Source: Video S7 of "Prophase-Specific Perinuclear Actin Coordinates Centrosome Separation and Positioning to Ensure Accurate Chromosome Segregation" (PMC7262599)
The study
The authors ask what controls the separation and positioning of the two centrosomes before the nuclear envelope breaks down in cultured human cells, and how microtubules, actin and the motor proteins dynein and Eg5 contribute.

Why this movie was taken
Many of the paper's assays use cells held in late G2 by a Cdk1 inhibitor. Here asynchronous, unarrested U2OS cells were filmed live to follow actin during a normal cell cycle. Green is GFP-alpha-tubulin (microtubules); red is SiR-actin, a live actin probe. There is one two-colour image panel, with no separate control panel. The methods describe spinning disk confocal imaging at 37°C with a 60x objective, and movies shown as maximum projections of z-stacks. The clock at top left is in hours and minutes (the last two digits appear to be seconds) and runs from 08:45 to 10:51. The frame interval is not stated for this movie; the paper's default is 5 min. Scale bar 10 µm.

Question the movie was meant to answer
How, if at all, does the distribution of actin in an unarrested cell change over time, where, and when relative to changes in the microtubules and the cell?

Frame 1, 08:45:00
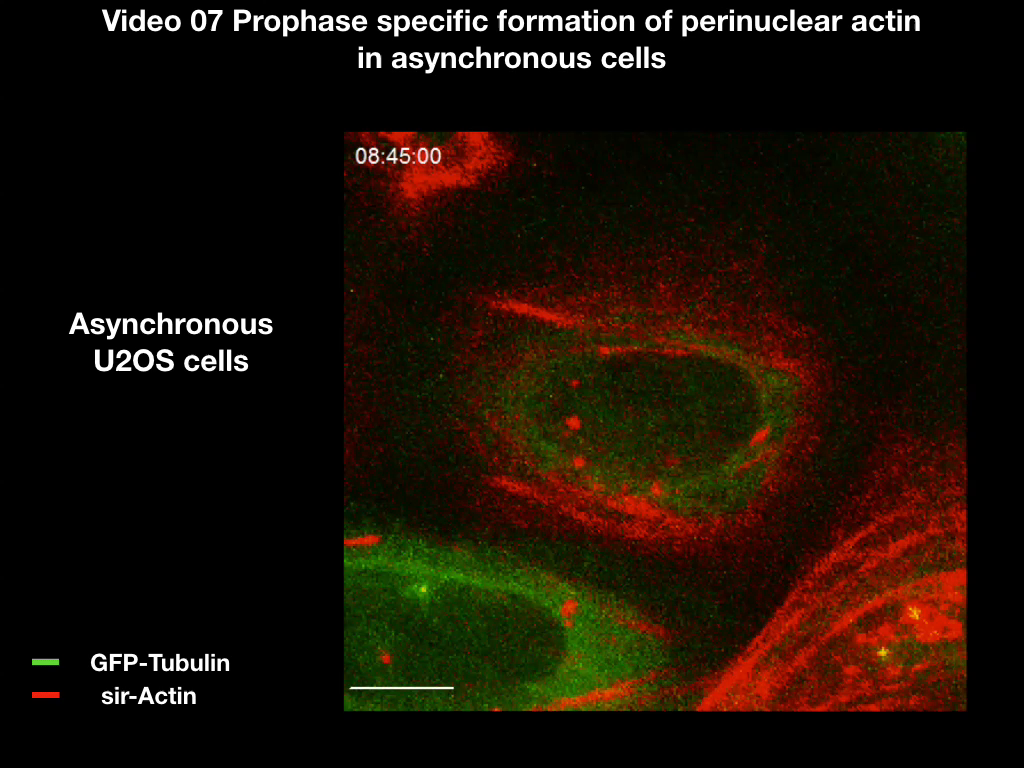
These U2OS cells each carry two force-generating networks. Microtubules grow from centrosomes, and actin forms contractile stress fibres and a cortex under the membrane. Before division the duplicated centrosomes must move apart along the nucleus so that they can build a bipolar spindle. In other work, Eg5 slides antiparallel microtubules apart, dynein at the nuclear envelope holds and pulls centrosomes, and actin flow or stiffness can help or resist. The movie asks whether actin itself reorganises as an uninhibited cell goes through this stage.

At the start, the cells look mostly interphase-like. In the central cell, SiR-actin marks fibres flanking the nucleus and a diffuse periphery, while GFP-tubulin surrounds a dark nucleus that excludes it, so the envelope is probably intact. The neighbour at lower left also excludes tubulin from its nucleus and shows one centrosome-like focus. The cell at lower right is still spread, with long parallel stress fibres, yet two compact, star-like tubulin foci lie about 5 µm apart in projection. These are probably separated centrosomes with small asters, making this cell the best candidate for late G2 or early prophase. Actin patches lie around them, but no continuous actin ring is evident around any nucleus.

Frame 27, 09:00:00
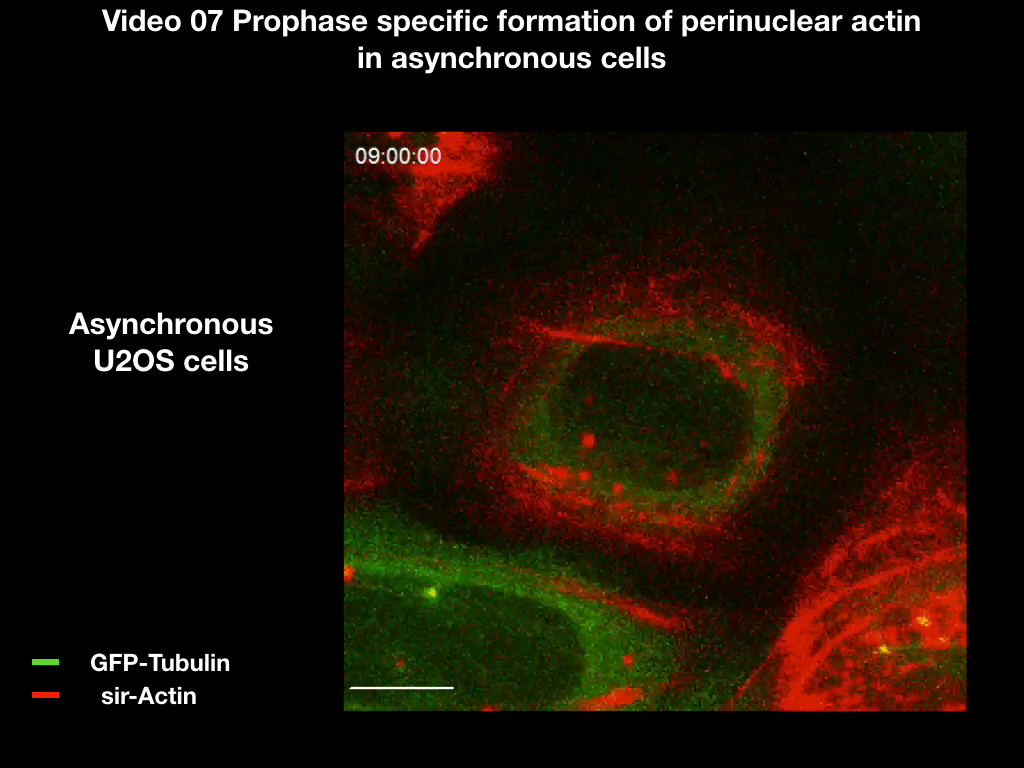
The cell with two centrosomes lets go of part of its substrate, and its centrosome pair shifts back with it. Its long stress fibres hold until about 08:57. By 09:00 the corner of its edge nearest the lower-left neighbour has pulled in by about 4 µm, leaving a thin strand, and the fibres bow more strongly around the cell body. Myosin II contraction overcoming weakened focal adhesions would release an edge this abruptly. This may be the start of mitotic rounding, which in other work begins with adhesion disassembly, but ordinary retraction by a migrating cell would look the same. Between 08:57 and 09:00 both tubulin foci move nearly 2 µm in the direction of withdrawal, reversing a similar earlier drift, and stay about 4–5 µm apart without clearly growing. There is no sign yet of further separation or aster maturation.

The central cell draws in slightly around a nucleus that still excludes tubulin. At 08:54 actin briefly borders much of its nucleus: a straight bundle lies along the upper edge, a segment along the side facing the retracting cell and a finer line below. By 09:00 this outline has broken up. The upper bundle runs straight on past the nucleus, so much of it is probably stress fibre lying against the nucleus rather than a perinuclear shell.

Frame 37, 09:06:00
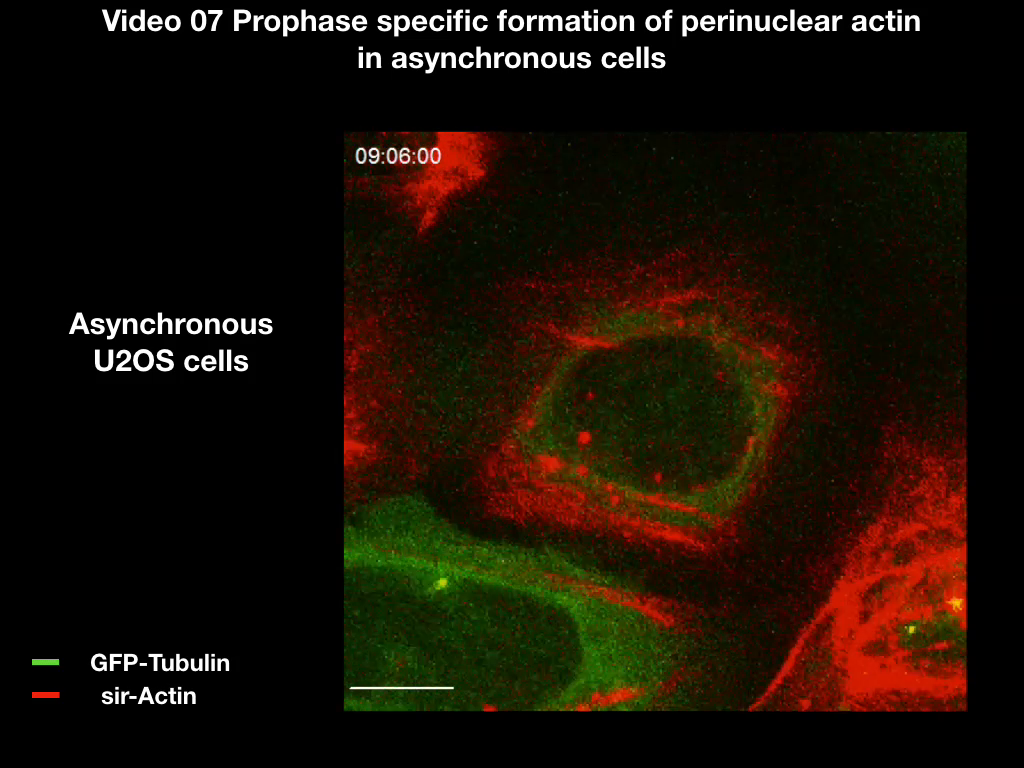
The cell with two centrosomes keeps pulling away from the central cell, and its centrosome pair now travels with it. The facing edge withdraws by roughly 5 µm in six minutes, leaving a straight, actin-rich strand that is probably a retraction fibre or tail still anchored to the substrate. Both foci shift about 3–4 µm in the same direction while staying about 5 µm apart, so the cell body is probably carrying them rather than Eg5 or dynein driving them apart. Such one-sided withdrawal fits migration at least as well as mitotic rounding, which weakens the case for early prophase.

In the central cell, the long actin fibre along the upper nuclear border shortens, while parallel bundles sharpen below the nucleus, suggesting local stress-fibre remodelling. A short actin segment lines the side of the nucleus facing the retracting neighbour, but actin does not encircle the nucleus. Tubulin remains excluded, so the envelope is probably intact.

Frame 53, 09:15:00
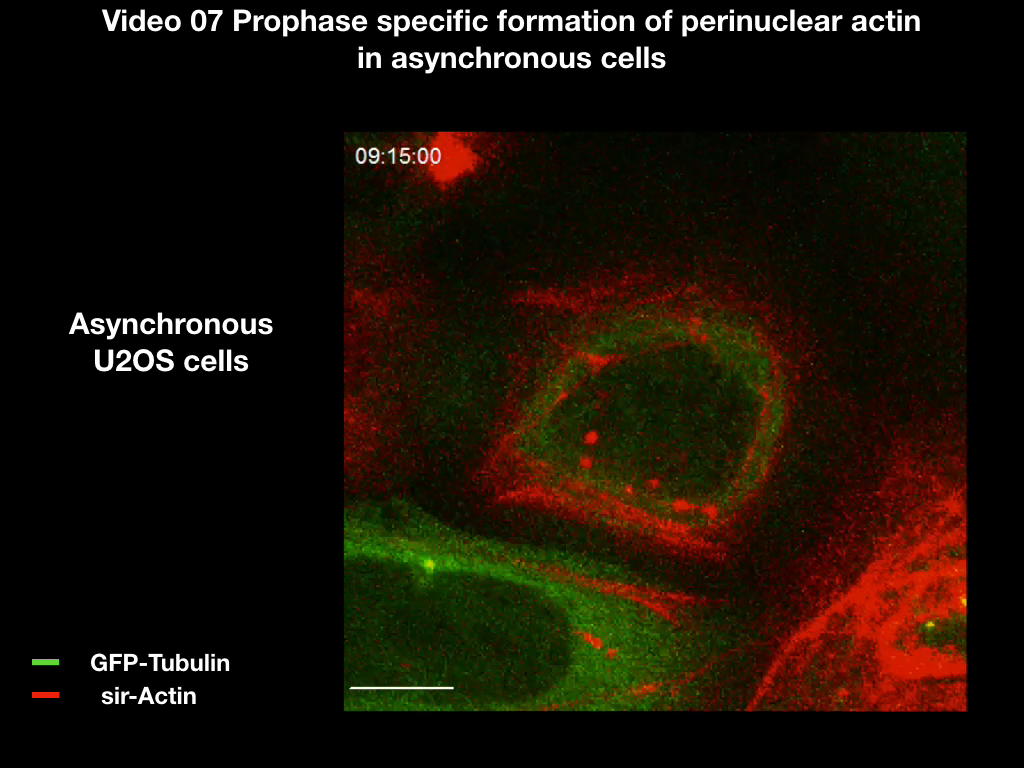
The central cell rearranges the actin bundles beneath its nucleus without losing them. The inner bundle, closest to the nucleus, holds until about 09:12 and by 09:15 is reduced to short pieces and puncta, while the outer bundle weakens slightly but stays in place. Severing of one fibre, or its loss of adhesion tension, would fit. Thin actin segments follow the upper and facing-side nuclear edges, inside the tubulin collar. The facing-side line resembles the one seen earlier, so this is not clearly a new structure. It could be early perinuclear actin or merely cortical and stress-fibre actin projected over the nucleus, and it does not close into a ring. Tubulin remains excluded and no centrosome pair is resolved, so the stage is uncertain.

The cell with two centrosomes withdraws more slowly, its tail still anchored. Its foci approach to roughly 4 µm in projection by 09:09, before one reaches the field's edge. They are not visibly separating, and rotation of the pair could explain the shortening. The lower-left cell's single centrosome shifts about 2 µm, roughly with its nucleus.

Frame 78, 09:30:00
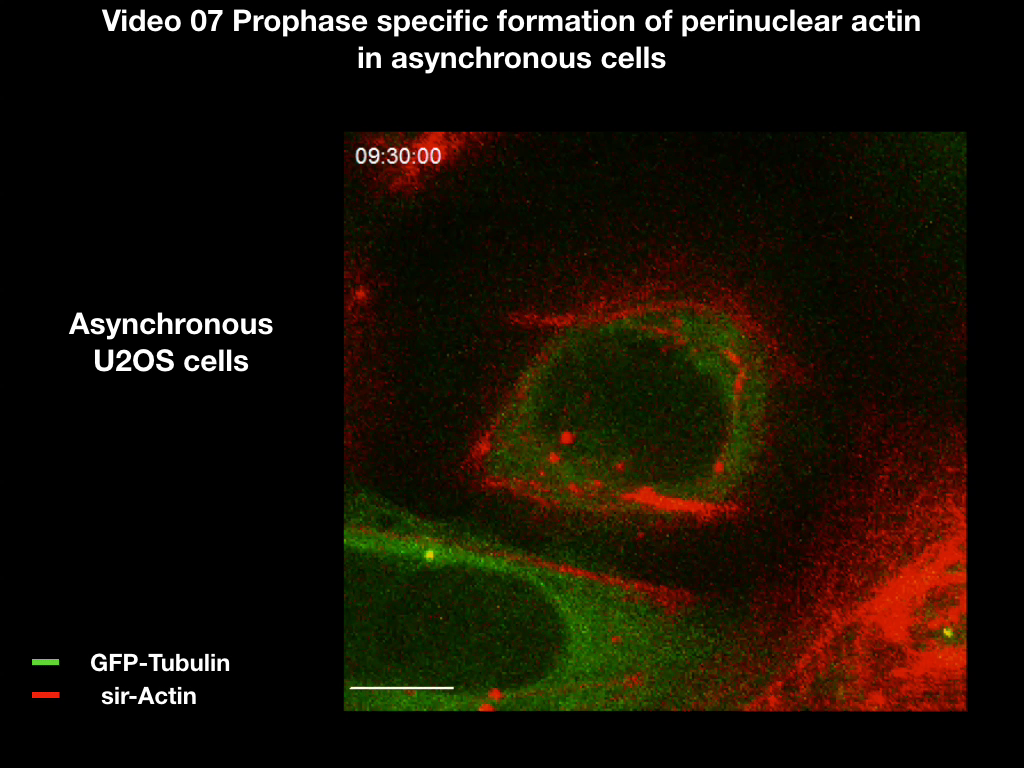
The central cell consolidates its basal actin into one thick bundle and then begins to let it shorten. The bundles beneath the nucleus draw together from 09:18, form a continuous bundle about 13 µm long at 09:24–09:27, and by 09:30 it is down to about 9 µm. Myosin II pulling filaments together is a likely cause of the merging, and loss of anchorage at one end of the shortening. Parallel fibres in the lower-left neighbour also merge into one. The actin arc above the nucleus sharpens and lies closer to it.

Actin on the nuclear side facing the retracting neighbour weakens around 09:18–09:21, then by 09:30 appears as a sharper segment inside the tubulin collar. Its recurrence there makes local perinuclear assembly more plausible, but it remains partial, and a projected cortical fibre could look similar. The nucleus still excludes tubulin, so its envelope is probably intact, and no centrosomes are resolved.

The two-centrosome cell keeps withdrawing and its tail loses definition. Only one focus remains in view, so separation can no longer be measured.

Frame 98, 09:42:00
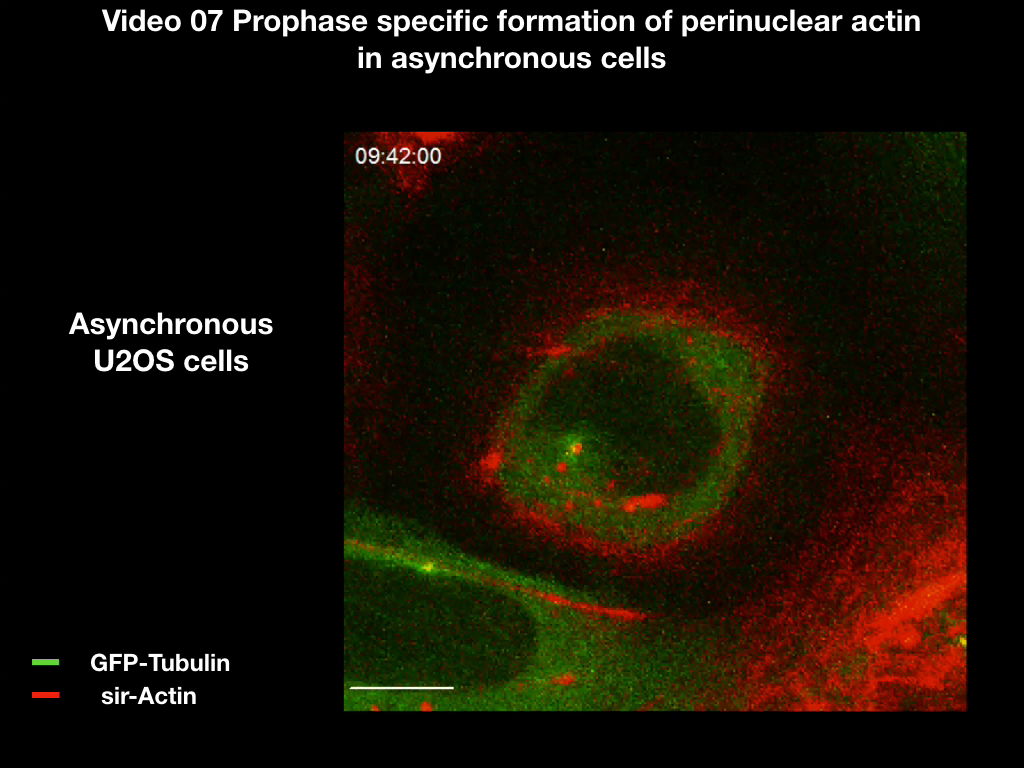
The central cell is now rounding up and strengthening a centrosome, so it replaces the retracting neighbour as the best candidate for approaching mitosis. Its angular outline becomes more nearly circular, and the anchored fibres shorten together: the thick bundle beneath the nucleus falls from about 9 to 3.5 µm, mostly after 09:36, and the upper one shrinks to a stub. Loss of focal adhesions, with cortical contraction, would explain both.

A tubulin focus, faint at 09:33, is distinct beside the nucleus by 09:36 and by 09:42 lies about 2.5 µm farther over it, within a brighter haze. Added γ-tubulin and microtubule nucleation could produce this, although the centrosome may partly have moved into view. It overlaps an actin punctum, and no partner is resolved.

Actin on the nuclear side facing the neighbour is strongest at 09:33, when a short rod lies directly on the nuclear edge with a broad tubulin collar outside it. It then shortens, breaks into puncta by 09:39 and is nearly gone by 09:42. Such a brief appearance weakens the case for a lasting perinuclear assembly; it was probably a stress-fibre remnant or a transient patch. Tubulin remains excluded from the nucleus, so rounding precedes envelope breakdown here.

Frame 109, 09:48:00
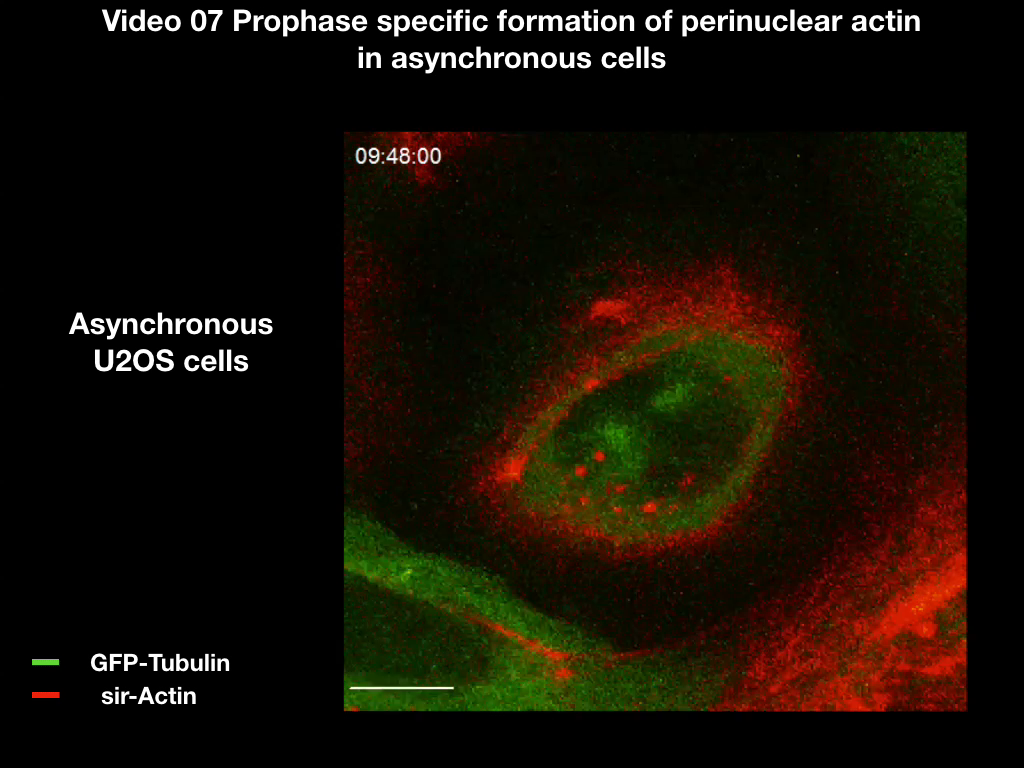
The central cell now shows two tubulin foci over its nucleus, about 7 µm apart in projection at 09:48, so it is probably in prophase with an already separated centrosome pair. The first focus brightens and elongates as it moves farther over the nucleus by 09:45. At that moment a weaker tubulin patch, with a small actin fragment beside it, presses into the far nuclear edge about 11 µm away; by 09:48 a distinct focus lies about 3–4 µm from that spot, over the nucleus. If these are the same centrosome, the pair had separated before it could be clearly seen and is now drawing closer rather than apart. Forces that oppose Eg5 sliding, from dynein, microtubules or actin, could do this, but the link between patch and focus is only probable.

The cell's last thick basal bundle persists at 09:45, then is reduced to puncta by 09:48, consistent with continuing adhesion loss. The outline lengthens from round to oval, so rounding is not steady. A thin actin line now follows much of the upper nuclear border, inside the tubulin collar. It could be early perinuclear actin or projected cortex, and it does not close into a ring. Much of the nucleus remains darker than the collar, so the envelope is probably still intact.

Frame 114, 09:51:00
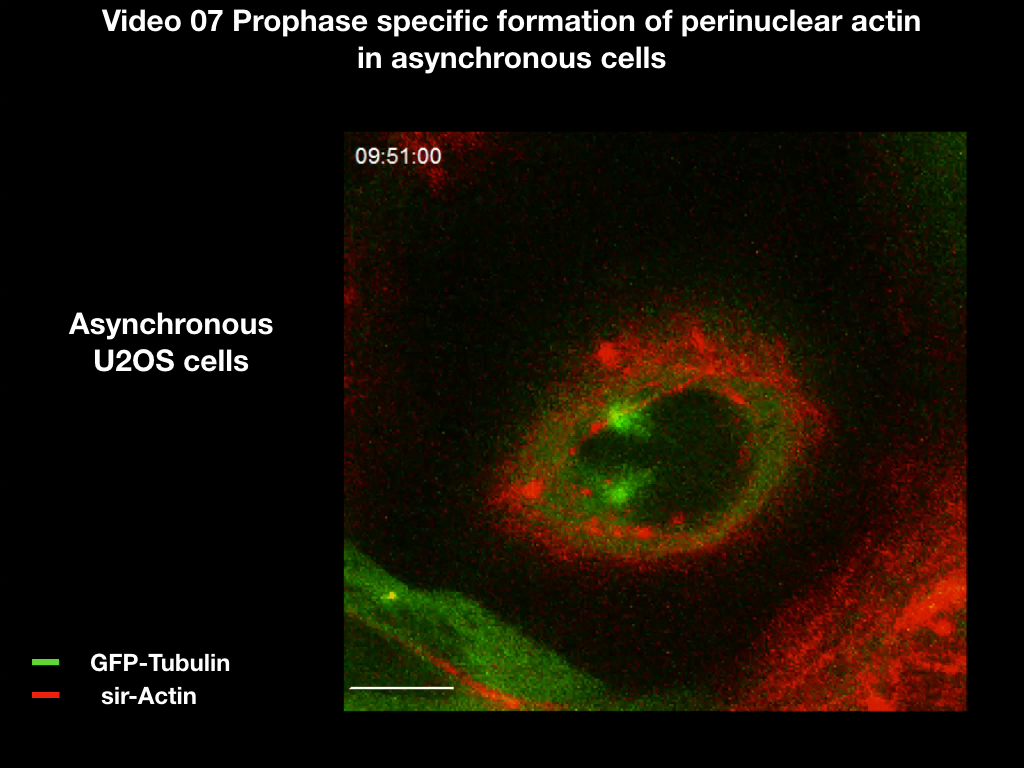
The central cell has matured two centrosomes while its nucleus is still closed, so prophase is now well supported. Both foci brighten and sharpen into small asters with microtubules fanning over the nucleus, consistent with γ-tubulin recruitment, though better focus may contribute. They now sit on one side of the nucleus, still about 7 µm apart, but the line joining them has turned by roughly 60° in three minutes. The pair has been reoriented rather than pushed farther apart; dynein on the envelope or nuclear rotation could do this, and a tilted pair could hide some separation.

Actin now traces more of the nuclear border: a thin line runs from the upper centrosome along the upper edge, a thicker segment lies farther round, and puncta line the lower edge. Lying inside the tubulin collar, against a sharply tubulin-free nucleus, these pieces make perinuclear actin more convincing than at 09:48, though still discontinuous. Some puncta may be stress-fibre remnants.

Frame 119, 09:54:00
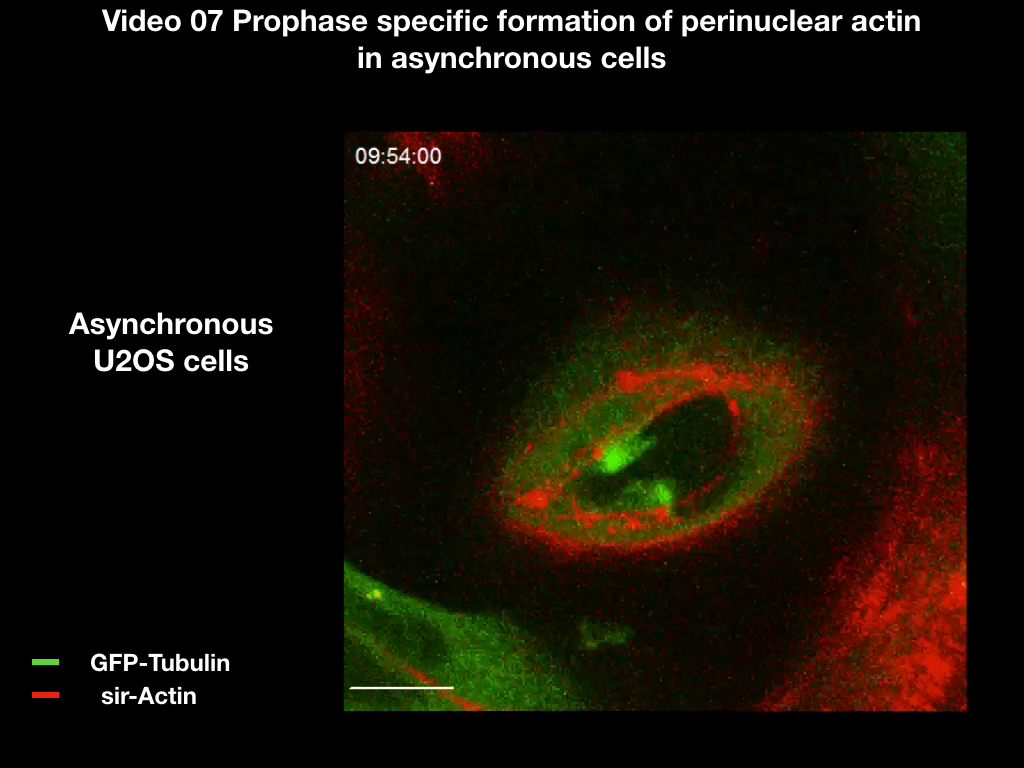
The central cell is now building actin around its still-closed nucleus. Thin actin lines run along the upper border, around the far tip and back along the side facing the retracting neighbour, where actin had nearly vanished by 09:42. Together with a stronger line below, they almost enclose the nucleus. On that facing side the actin lies well inside the cortex, separated from it by the tubulin collar, so projected cortex is now a poor explanation. Local nucleation at the envelope is probable, though the thick bundle above the nucleus may be a stress-fibre remnant.

Both asters brighten, especially the upper one, consistent with continued maturation. Each centrosome moves about 4 µm, and their axis turns by roughly 55°, while their projected spacing falls to about 6 µm. The pair is therefore still reorienting, not visibly separating, although tilt could hide separation. The nucleus narrows into a lens, perhaps squeezed by actin or microtubule forces or simply rotated. It still excludes tubulin, so this actin precedes envelope breakdown.

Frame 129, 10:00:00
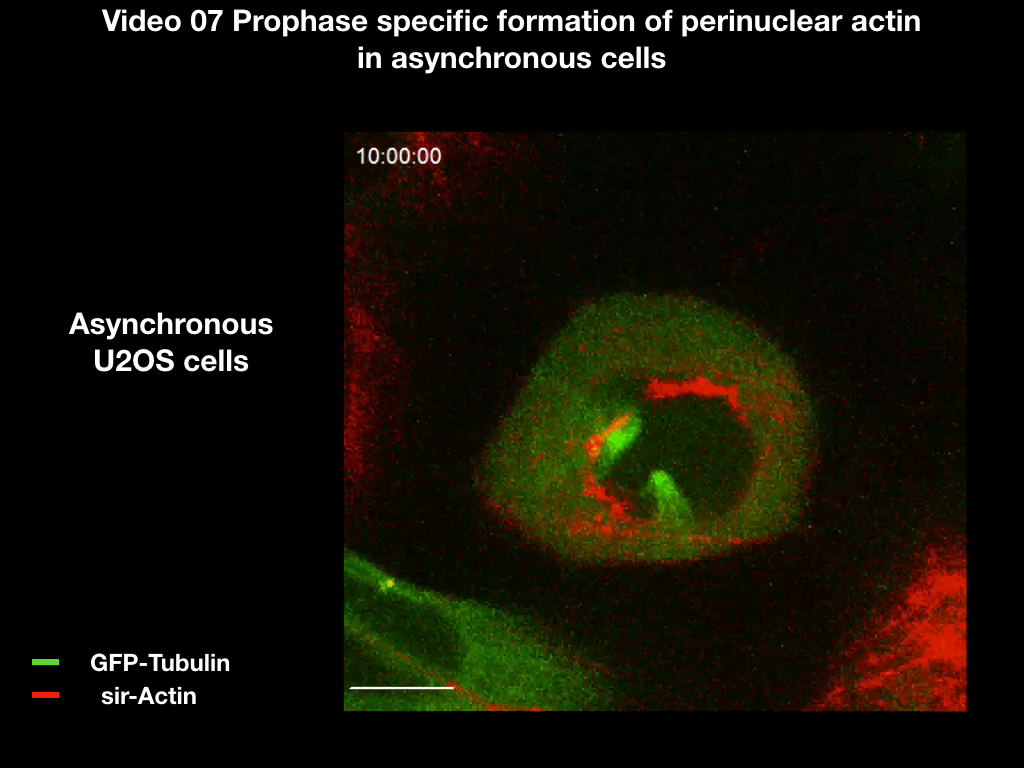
The central cell lets go of its pointed anchorage facing the neighbour and its body swells, while actin gathers against its still-closed nucleus. At 09:57 a straight actin line still runs past the upper centrosome and along the nucleus toward that tip. By 10:00 the tip has pulled in, the line is gone, and short, thick actin pieces hug the upper border, the upper centrosome and the lower nuclear edge. A corner on the opposite side of the cell still points outward, so release is not complete. The nucleus relaxes from a lens to nearly round, so tension in the anchored fibre had probably been squeezing it. Some perinuclear actin may therefore be collapsed stress fibre rather than new assembly. In other U2OS cells an actin network accumulates on the outside of the nuclear envelope in prophase, held there by the LINC complex (PMC6634967), so both sources are possible here. The facing-side arc fades at 09:57 and is only a thin line at 10:00, so the enclosure is uneven and dynamic.

Both asters stay strong, the lower one fanning toward the nuclear rim, but their projected spacing falls to about 4.5 µm at 09:57 and is about 5 µm at 10:00, so they are not separating. The nucleus remains darker than the cytoplasm, so this is still prophase.

